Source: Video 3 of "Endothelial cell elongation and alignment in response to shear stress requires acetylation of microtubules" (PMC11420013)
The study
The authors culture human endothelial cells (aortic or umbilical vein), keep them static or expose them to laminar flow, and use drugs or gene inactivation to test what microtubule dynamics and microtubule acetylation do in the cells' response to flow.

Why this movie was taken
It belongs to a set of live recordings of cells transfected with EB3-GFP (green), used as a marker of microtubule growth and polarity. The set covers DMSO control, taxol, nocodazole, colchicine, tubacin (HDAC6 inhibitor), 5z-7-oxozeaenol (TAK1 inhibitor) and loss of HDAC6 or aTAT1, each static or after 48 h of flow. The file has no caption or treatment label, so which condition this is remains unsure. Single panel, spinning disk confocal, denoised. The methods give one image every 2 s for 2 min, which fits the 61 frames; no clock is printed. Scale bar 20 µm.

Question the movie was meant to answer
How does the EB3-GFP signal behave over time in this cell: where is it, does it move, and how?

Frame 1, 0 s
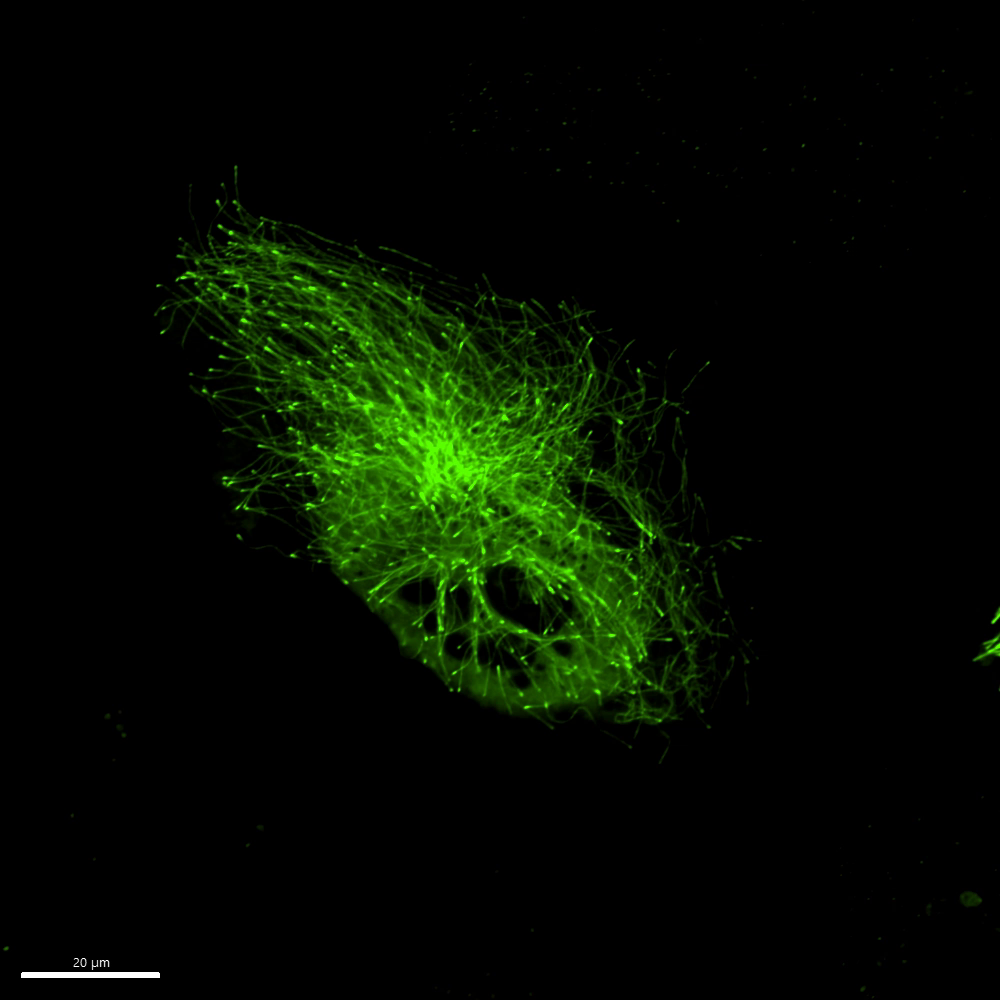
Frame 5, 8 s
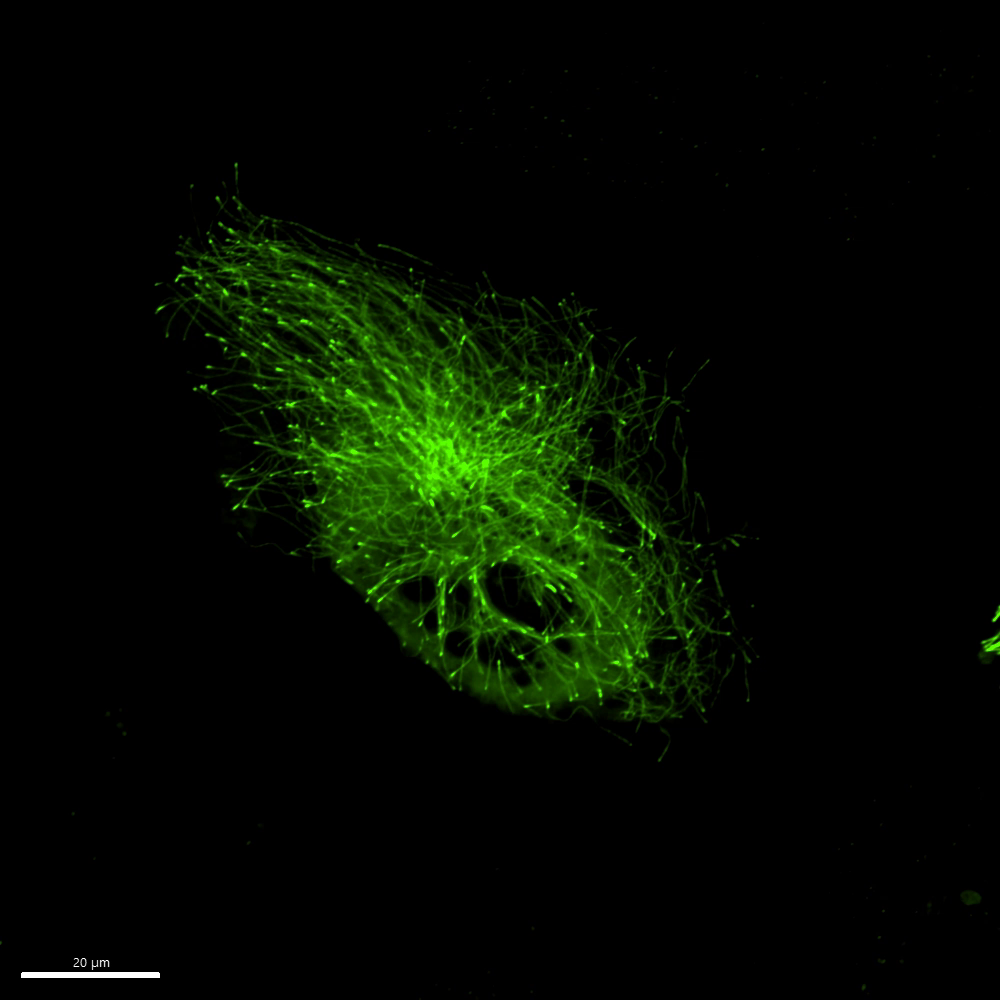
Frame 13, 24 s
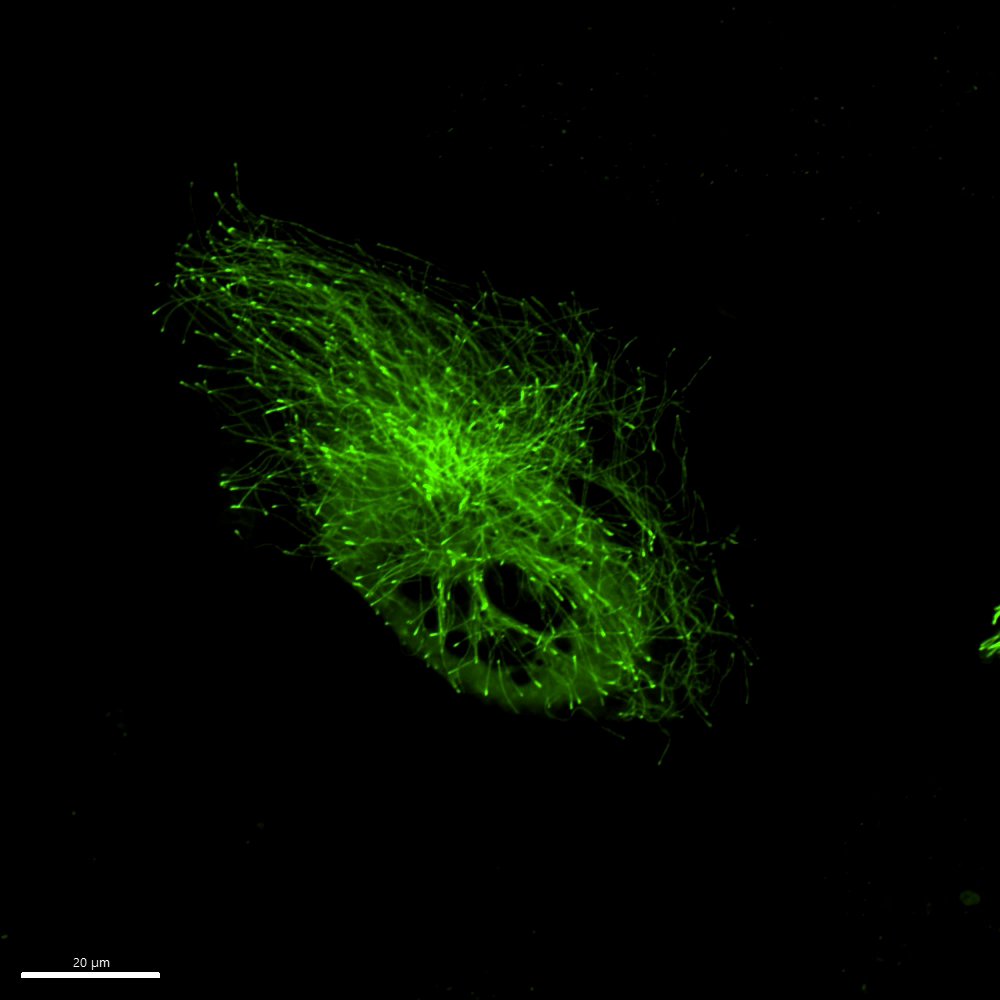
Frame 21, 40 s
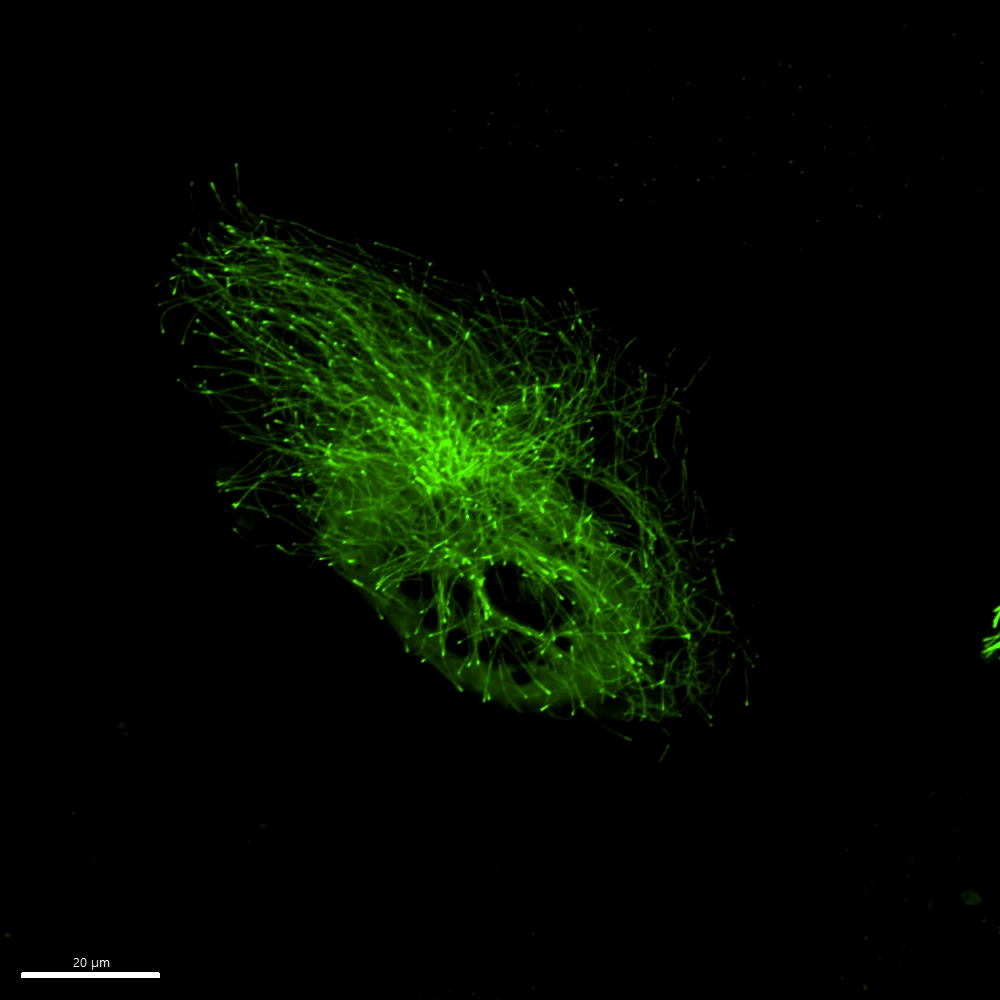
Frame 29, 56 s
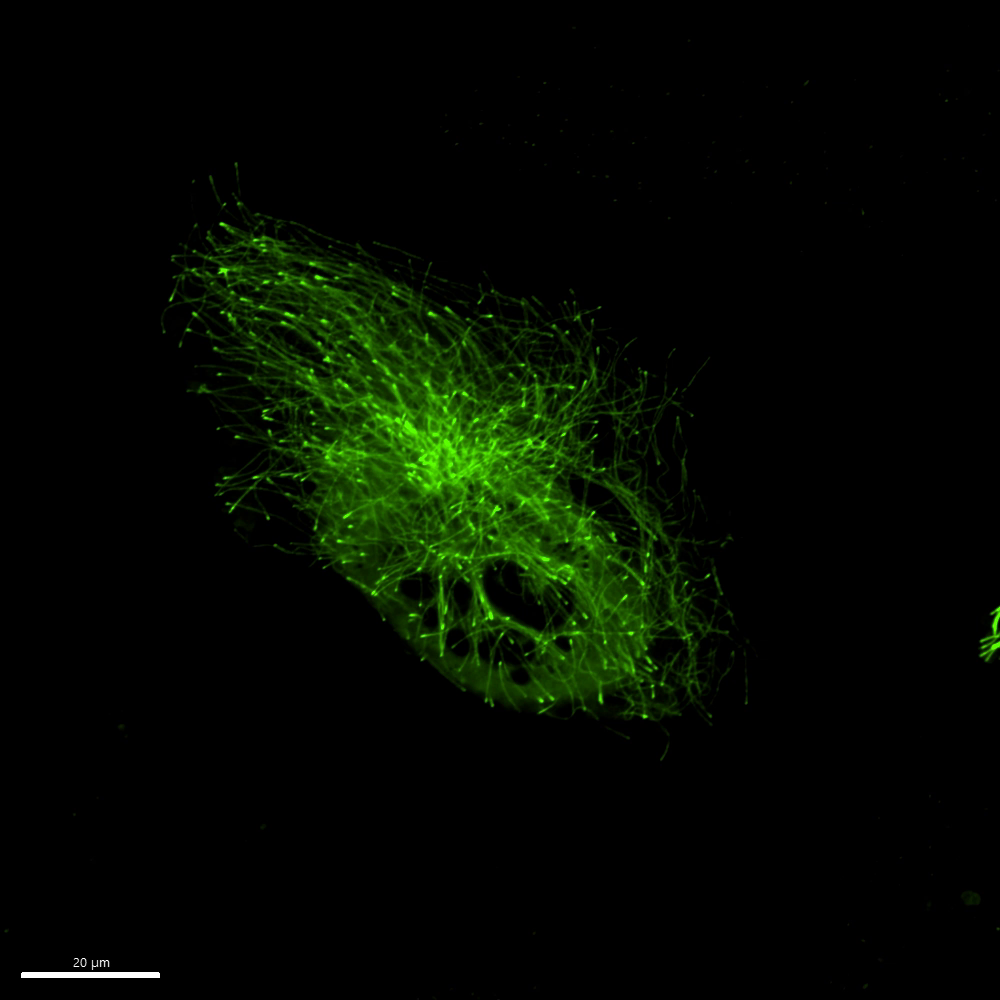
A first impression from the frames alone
EB3 caps are too long and too long-lived for such slow or absent growth. Seen: caps are about 1-2 µm long, while growing ends advance only about 0.05-0.14 µm/s (earlier notes) and some ends hold position with a cap for tens of seconds. Established: in the usual model the EB zone length is growth speed times the lifetime of the EB-binding lattice, so slow growth should give short comets and paused ends should lose EB within seconds. Inference: length divided by speed gives an apparent lifetime of roughly 10-30 s. Either lattice maturation is slowed, or EB3 is held at these ends by something other than fresh GTP-like tubulin, such as a drug-altered tip structure, a partner protein or high EB3-GFP levels. Slowed assembly alone explains the speed but not the cap length. This goes beyond the earlier remark that caps persist, because it predicts a measurable break in the speed-length relation.

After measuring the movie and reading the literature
Slow microtubule tips carry mostly short EB3 caps
In one nocodazole-treated endothelial cell the bright EB3 caps on isolated, slowly growing microtubule ends are mostly about 0.65 µm long rather than 1-2 µm and tend to brighten after the end grows, so the claimed 10-30 s cap lifetime is not supported, although caps do remain on some nearly still ends and a smaller change in lifetime could not be tested.

A growing microtubule end carries EB proteins on its newest stretch. In the usual model cap length is growth speed times the time the fresh lattice stays attractive. The first reader saw 1-2 µm caps on ends moving slowly or not at all and inferred a 10-30 s lifetime.

What is missing first: my calibration of the decay fit and matched-speed bootstrap gave no output, and there is one cell per condition, with the control under flow. Mechanism is therefore untested.

The cell matches the nocodazole, static panel of the labelled composite and of Suppl. Fig. S1D; Methods give 100 nM.

Slow growth is real: median 0.04 µm/s on 122 isolated ends, against a mean of 0.27 µm/s for 67 comets in the untreated flow cell, Video5. Cap length is not as stated: median width 0.65 µm where the filament itself appears 0.50 µm wide, and 13% of profiles exceed 1 µm. Bundled and saturated caps were left out.

Cap width rises from about 0.6 µm near zero speed to 0.94 µm above 0.09 µm/s; across 119 ends the correlation is weak but present (0.29). Rear length rises with slope 1.3 +- 0.5 s, within error of 0.84 +- 0.14 s in the control, where the same pipeline recovers a clear relation. Brightness follows growth by 2-4 s on average; 42 of 52 ends are positive at zero lag. EB3 is thus not simply locked on most tips.

Several results go the other way. Length is mostly intercept, not proportional to speed. Near-zero-speed caps keep about 90% of reference brightness. At matched speed the fitted decay length is about 1.5-2.5 times control, giving roughly 5-6 s against 1.5-2.5 s (my arithmetic). Of the six longest held tracks plotted, one is a clear capped end; it held for two minutes within 0.94 µm, stepping back and forth and dimming on retreat. Unresolved assembly flicker, blur and high EB3-GFP would explain this, by inference; a modest lifetime change is not excluded.

The paper describes 'pulsatile reduced trajectory' under nocodazole, without cap measurements in the passages read. Urazbaev 2021 already measured EB3 comets in nocodazole: slower, shorter, correlation kept, decoration time judged unchanged, and comets on nearly stationary microtubules at higher dose.

Verdict, for this one cell: slow ends with caps are real; the 1-2 µm length and 10-30 s lifetime are not supported; capped near-still ends are already known.

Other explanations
1. High EB3-GFP with some speed-independent binding at ends and lattice: likely contributor (about 50%, not exclusive). For: filaments glow along their length, lattice about 27% of cap. Against as sole cause: control lattice fraction is about 0.22. Expression not measured.
2. Slower lattice maturation or a drug-altered tip that holds EB3: about 15-20%. For: capped near-still ends; longer fitted decay at matched speed. Against: slopes not distinguishable; brightness responds in seconds in most ends; published nocodazole work judged EB3 decoration time unchanged, though at 30-50 nM in another cell type.
3. Several short-lived ends replacing one another: minor, about 10%. Possible in bundles; in kymographs, tracks 299, 21 and 346 each look like one continuous end.
4. Denoising, saturation or overlap making caps look long: contributor, about 30%. For: 949-1901 saturated pixels per sampled frame and crowding; isolated unsaturated ends are short.
5. Tracking error hiding slow motion: contributes to the held class; scatter about 0.03-0.2 µm.

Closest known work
PMC8606533 (Urazbaev 2021, opened by passage), nearest: EB3 comets in HT1080 cells. Same: nocodazole lowers speed and comet length (329 to 236 nm/s; 1252 to 525 nm), the length-velocity correlation remains (R 0.27), decoration time about 2 s (2.8 s with drug, judged the same); EB comets were also found at higher nocodazole on nearly stationary microtubules, length not determined. Differs: 30-50 nM, cancer cells, faster sampling. Left as new: at most rough cap measurements at the higher dose, in one endothelial cell.
PMC6398475 (opened by passage): in vitro, EB comet intensity linear with growth speed, EB3 brightest. No drug in the passages read.
PMC13322201 (opened by passage): EB1 comet length linear with growth in cells; the slope changes in mitosis, a real change of the kind proposed here.
PMC3672205 (opened by passage): in HUVEC, VEGF slows growth yet lengthens EB1 comets (2.17 to 3.03 µm) and can label the whole lattice; closest precedent for decoupling; different protein and cause.
PMC7018511, PMC4829430 (not opened, abstract openings only): slower GTP hydrolysis lengthens caps; EB cap size sets stability.

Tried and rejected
A check failed (module); checks returned no output, so synthetic-tip calibration, matched-speed bootstrap and dwell-time count are missing. Automatic detection caught many lattice crossings (about 750-1000 spots per frame), so analysis was limited to isolated ends with good fits. Debris outside the control cell contaminated slow bins in a check and was filtered by position and speed; the speed filter leaves few slow control ends. Raw fitted decay length was not used for the conclusion, but its result, which goes against it, is reported. Video5's folder was already in the data area and was glimpsed in a check before I opened it properly; its identity as control, flow is by eye from the composite. Thresholds were set by hand; p values are uncorrected, and frames within an end are not independent.

